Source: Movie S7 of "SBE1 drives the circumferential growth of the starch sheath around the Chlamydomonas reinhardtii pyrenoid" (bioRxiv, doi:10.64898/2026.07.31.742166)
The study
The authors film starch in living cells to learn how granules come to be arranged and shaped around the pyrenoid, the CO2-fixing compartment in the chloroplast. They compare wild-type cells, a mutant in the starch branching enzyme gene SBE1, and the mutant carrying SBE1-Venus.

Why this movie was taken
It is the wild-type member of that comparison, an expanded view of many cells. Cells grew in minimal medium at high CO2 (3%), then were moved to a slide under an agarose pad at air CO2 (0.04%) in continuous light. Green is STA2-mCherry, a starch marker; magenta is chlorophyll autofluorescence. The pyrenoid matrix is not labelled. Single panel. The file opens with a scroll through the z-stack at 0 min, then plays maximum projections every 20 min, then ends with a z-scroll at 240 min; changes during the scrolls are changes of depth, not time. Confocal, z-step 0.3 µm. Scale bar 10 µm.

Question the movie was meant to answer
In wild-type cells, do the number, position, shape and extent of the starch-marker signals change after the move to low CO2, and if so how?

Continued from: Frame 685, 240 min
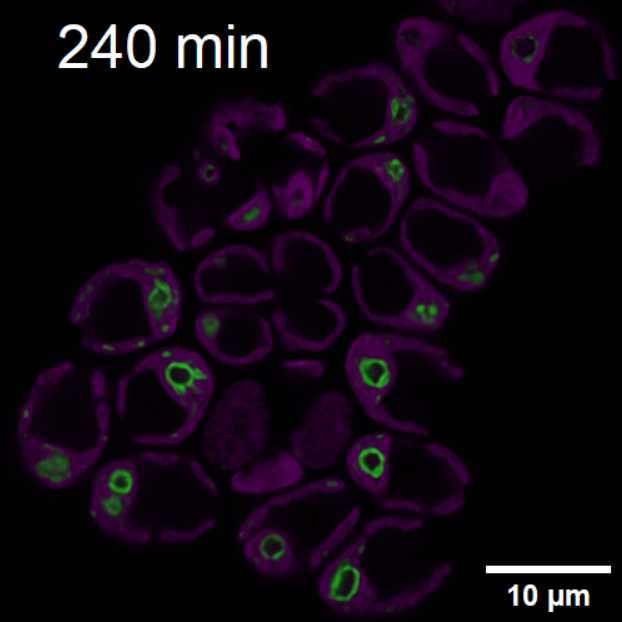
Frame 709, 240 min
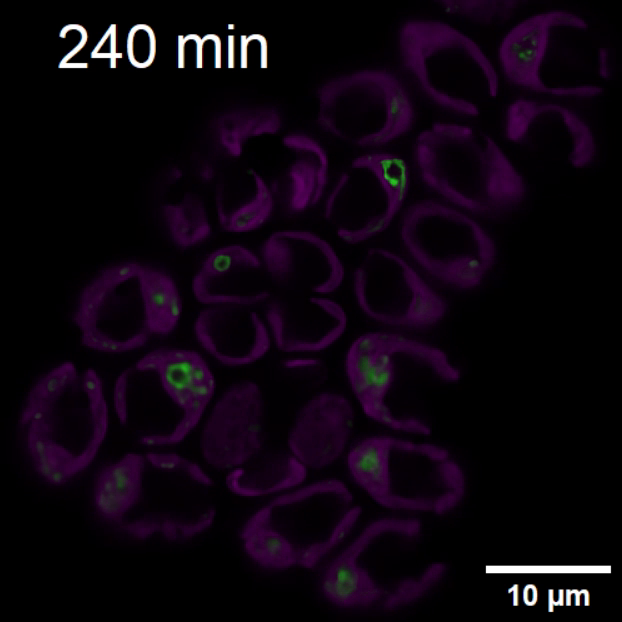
No time passes here. The focus goes deeper through the same cells, and most lower and right-hand shells close into mottled STA2 patches, the starch caps at their far poles. These sheaths therefore cover the pyrenoid in three dimensions.

Other shells open at this depth. In the upper cell above the central group, the lumpy body becomes an angular ring around a clear dark core, with starch trailing along one side. In the central group's upper-left daughter, a dim patch becomes a ring a little over 1 µm across. It lies roughly 2 µm below the small ring seen at shallower planes, with almost no signal between them, so it is a separate body that the projection laid over the first.

Beside the left-hand shell, the projecting bars give way to rounded pieces, favouring separate granules abutting the sheath. The top-right cell's outline breaks into small beads, as a cap of tiny, loosely fitted plates would. The central group's right-hand daughters still show only lobes, because their bases lie deeper.

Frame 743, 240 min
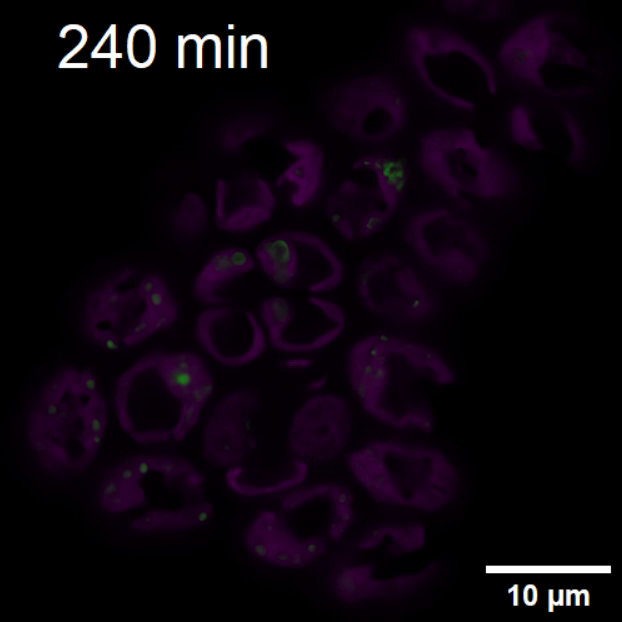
No time passes here. As the focus goes deeper through the same cells, the bases of the central group's right-hand daughters come into the section with the sheaths seen in projection. In the upper one, STA2 traces an oval ring, about 1.5 µm across, in the thick chloroplast base, and the lower one has a dimmer patch in the same place. All four sisters therefore carry starch at a probable pyrenoid, though in unequal amounts.

In the upper-left sister, the second ring fades to a patch as another, about 1 µm across, appears beside it. This is the side-by-side body seen in projection, and the third in this daughter: a small adjoining sheath or a rim-labelled granule.

The angular shell above the group ends in a cap of several separate pieces, supporting assembly from abutting plates. Most lower and right-hand pyrenoids drop out of view, while small granules remain in the peripheral lobes of several cells, confirming that stromal starch is not fully consumed.

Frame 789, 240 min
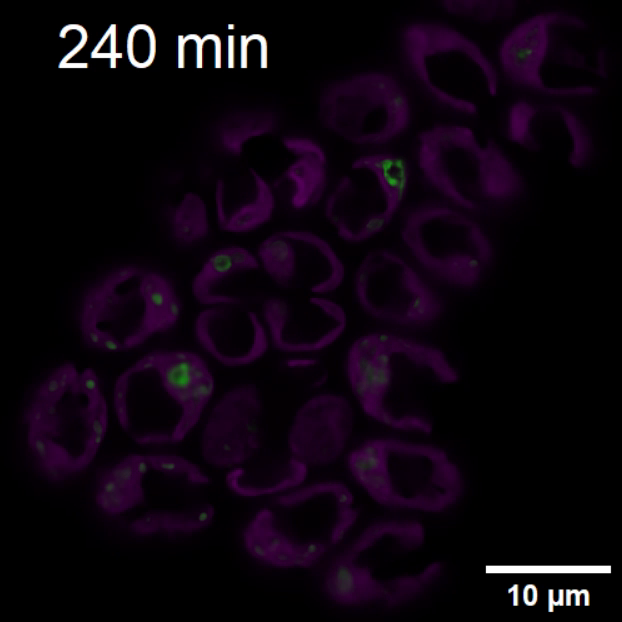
No time passes here. The focus goes deeper through the same 240 min cells and then returns, so shells that vanish and reappear are not being remodelled. At the deepest planes, both right-hand daughters of the central group prove to have hollow sheaths. The upper one's STA2 ring sharpens around a dark core, with a dimmer extension on one side, probably the smaller of the two touching rings that projections showed in this daughter from 120 min on. The lower one's patch opens into a thinner oval ring, under 2 µm across. Because these rings could be followed in projection through the later frames, this pair probably inherited its sheaths. Their faintness may partly reflect depth as well as less starch.

The upper-left sister's rings peak at three different depths, confirming distinct bodies, although the smallest could still be a rim-labelled granule. Such multiplicity would fit pyrenoid material gathering at several sites after division, which other work describes when fission fails [PMC10473226].

On the way back, the angular shell above the group reopens, and right-hand and lower pyrenoids reappear as mottled caps.

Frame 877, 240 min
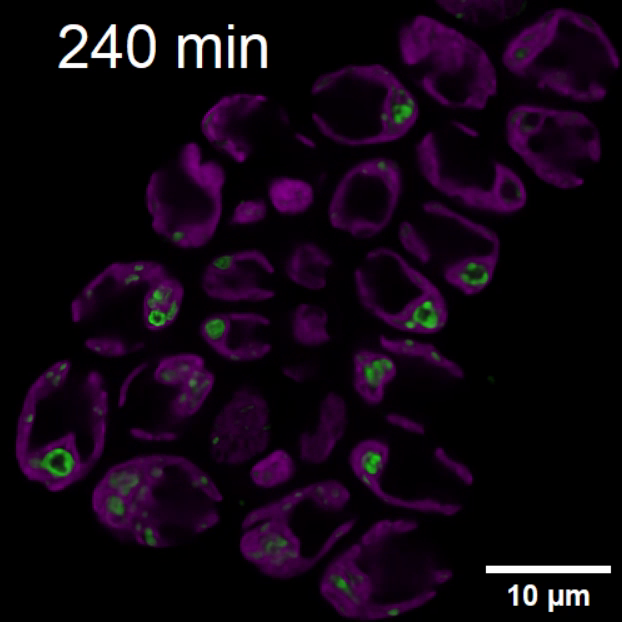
No time passes here. The focus sweeps back through the same 240 min cells toward the starting section, so rings that open and close are one shell cut at successive depths. Right-hand and lower pyrenoids pass from mottled STA2 caps to hollow rings and back to caps, showing that starch covers both poles as well as the sides. The paired rings at lower left lie side by side with a dark core each, again favouring two sheathed pyrenoids.

The upper-left dividing cell's products can now be compared through their depth. The compact bar is the edge of a beaded ring; a sister has a thin ring, another a dark core with faint rim and one bright granule, and a fourth an oval with dotted STA2. These are probably small pyrenoids, sheathed unequally.

Overall, wild-type cells shift from mostly scattered granules to curved pyrenoid sheaths, although some upper-right cores stay weakly covered and stromal granules persist elsewhere.

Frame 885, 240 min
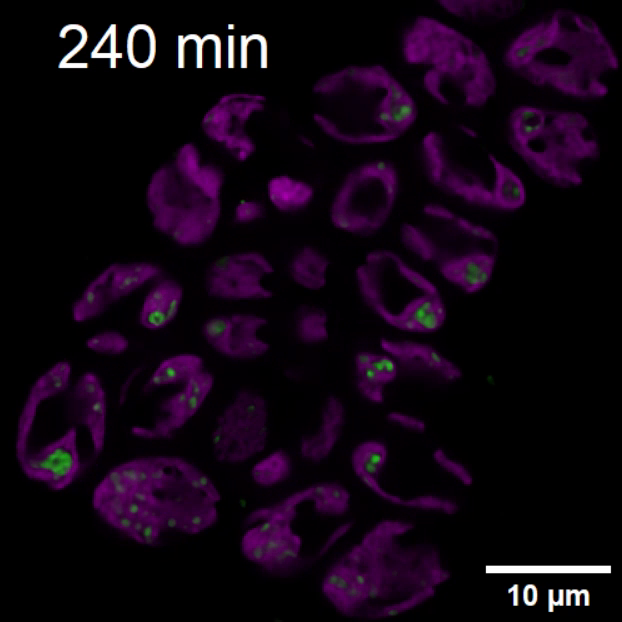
No time passes here. The focus reaches the near face of the same 240 min cells, so the shells that close have not been dismantled. At far lower left, the hollow ring becomes a mottled STA2 patch, and several right-hand sheaths end in two to four separate pieces, as expected where a section grazes a cap of abutting plates.

Two weakly covered upper-right pyrenoids gain STA2 at this depth: one dark core closes into a small dim patch, and another oval acquires bright pieces along part of its edge. My "weakly covered" thus describes uneven plates, better developed on some faces than others. A neighbouring rimless hole is probably a gap between lobes.

The lower-left two-ring cell again shows many small rounded granules in its peripheral stroma. Wild-type starch therefore shifts from scattered granules towards curved pyrenoid sheaths, but incompletely. Stromal breakdown with new plate growth is the likely route, though STA2 location alone cannot prove it.

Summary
Chlamydomonas fixes CO2 in the pyrenoid, a Rubisco condensate at the base of the chloroplast. In other work, starch plates around it are thought to limit CO2 leakage [PMC10473226]. At 0 min, after growth at high CO2, most cells hold many separate STA2-marked granules throughout the stroma. Pyrenoid starch is already present too: a few cells have a nearly complete ring about 2 µm across, and several more have coarse granules or a short plate against a dark core. At air CO2, undivided cells change slightly by 40 min and clearly from 80 min: lobe granules shrink or vanish as rings or compact shells emerge at the chloroplast base. By 240 min, depth sections show hollow, sometimes angular sheaths with capped poles in most left, lower and right-hand cells, whereas four upper-right cells lose signal at the pyrenoid as well as in the stroma. Stromal breakdown with new plate growth is the likely route, but granule movement or STA2 relocation is not excluded. Some cells divide meanwhile. In the large central cell, one ring at 60 min becomes two and then rings in both halves; its four daughters each have some sheath by 240 min. The lower-central cell loses its ring by 160 min as its chloroplast cleaves.

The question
Yes, all four features change in most undivided cells. Separate STA2 spots become fewer, from roughly 640 to 280 detected in the field, and the total area of clear signal falls by about half, so starch is not simply gathered up. Signal shifts from the lobes to the chloroplast base; rounded granules give way to curved plates; and STA2 extends around most of a probable pyrenoid instead of lying in scattered spots or partial edges. The 0 and 240 min projections show this best, with 80–160 min giving the timing and the 240 min z-scroll confirming hollow shells. In the companion sbe1 mutant movie, taken the same way, clear signal area falls only about a sixth and clustered separate granules remain at 240 min without such smooth shells, so handling and imaging alone do not produce them. The answer is clear for redistribution but partial for mechanism and completeness: the matrix is unlabelled, STA2 does not measure starch mass, the stack covers only about 4 µm, no high-CO2 control is shown, and stromal granules persist in several cells.

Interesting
1. The lower-central cell loses its ring as cleavage begins, and its daughters show only specks at 240 min, whereas the central cell's rings pass through division. Division may sometimes dismantle the sheath, perhaps as matrix disperses. The ring lay near the deepest planes, so loss is likely but not certain; the cause is unknown. Image labelled Rubisco and STA2 through synchronized divisions at constant CO2, with deeper stacks.

2. The lower-left cell has two separately walled rings, about 1.6 and 1.3 µm across, each with its own dark core, and the left-edge cell has a similar large and small pair. They may have two pyrenoids, with each condensate directing its own sheath. Two shells are very likely; two pyrenoids are probable, though in other work only about 3% of wild-type cells showed several [PMC10473226]. Label the matrix, or use mutants with multiple or no condensates.

3. Stromal loss and sheath strength are uncoupled: four upper-right cells begin with starch at their pyrenoids, yet that signal falls by 60–85% along with their stromal granules, while the two-ring cell keeps many granules beside strong sheaths. Sheath building may depend on local CO2, light or cell-cycle stage as well as stored starch. The contrast is clear and is not uniform bleaching; the explanation is speculative. Track synchronized cells under controlled CO2 and light, measuring starch independently of STA2, with isotope labelling to trace its carbon.

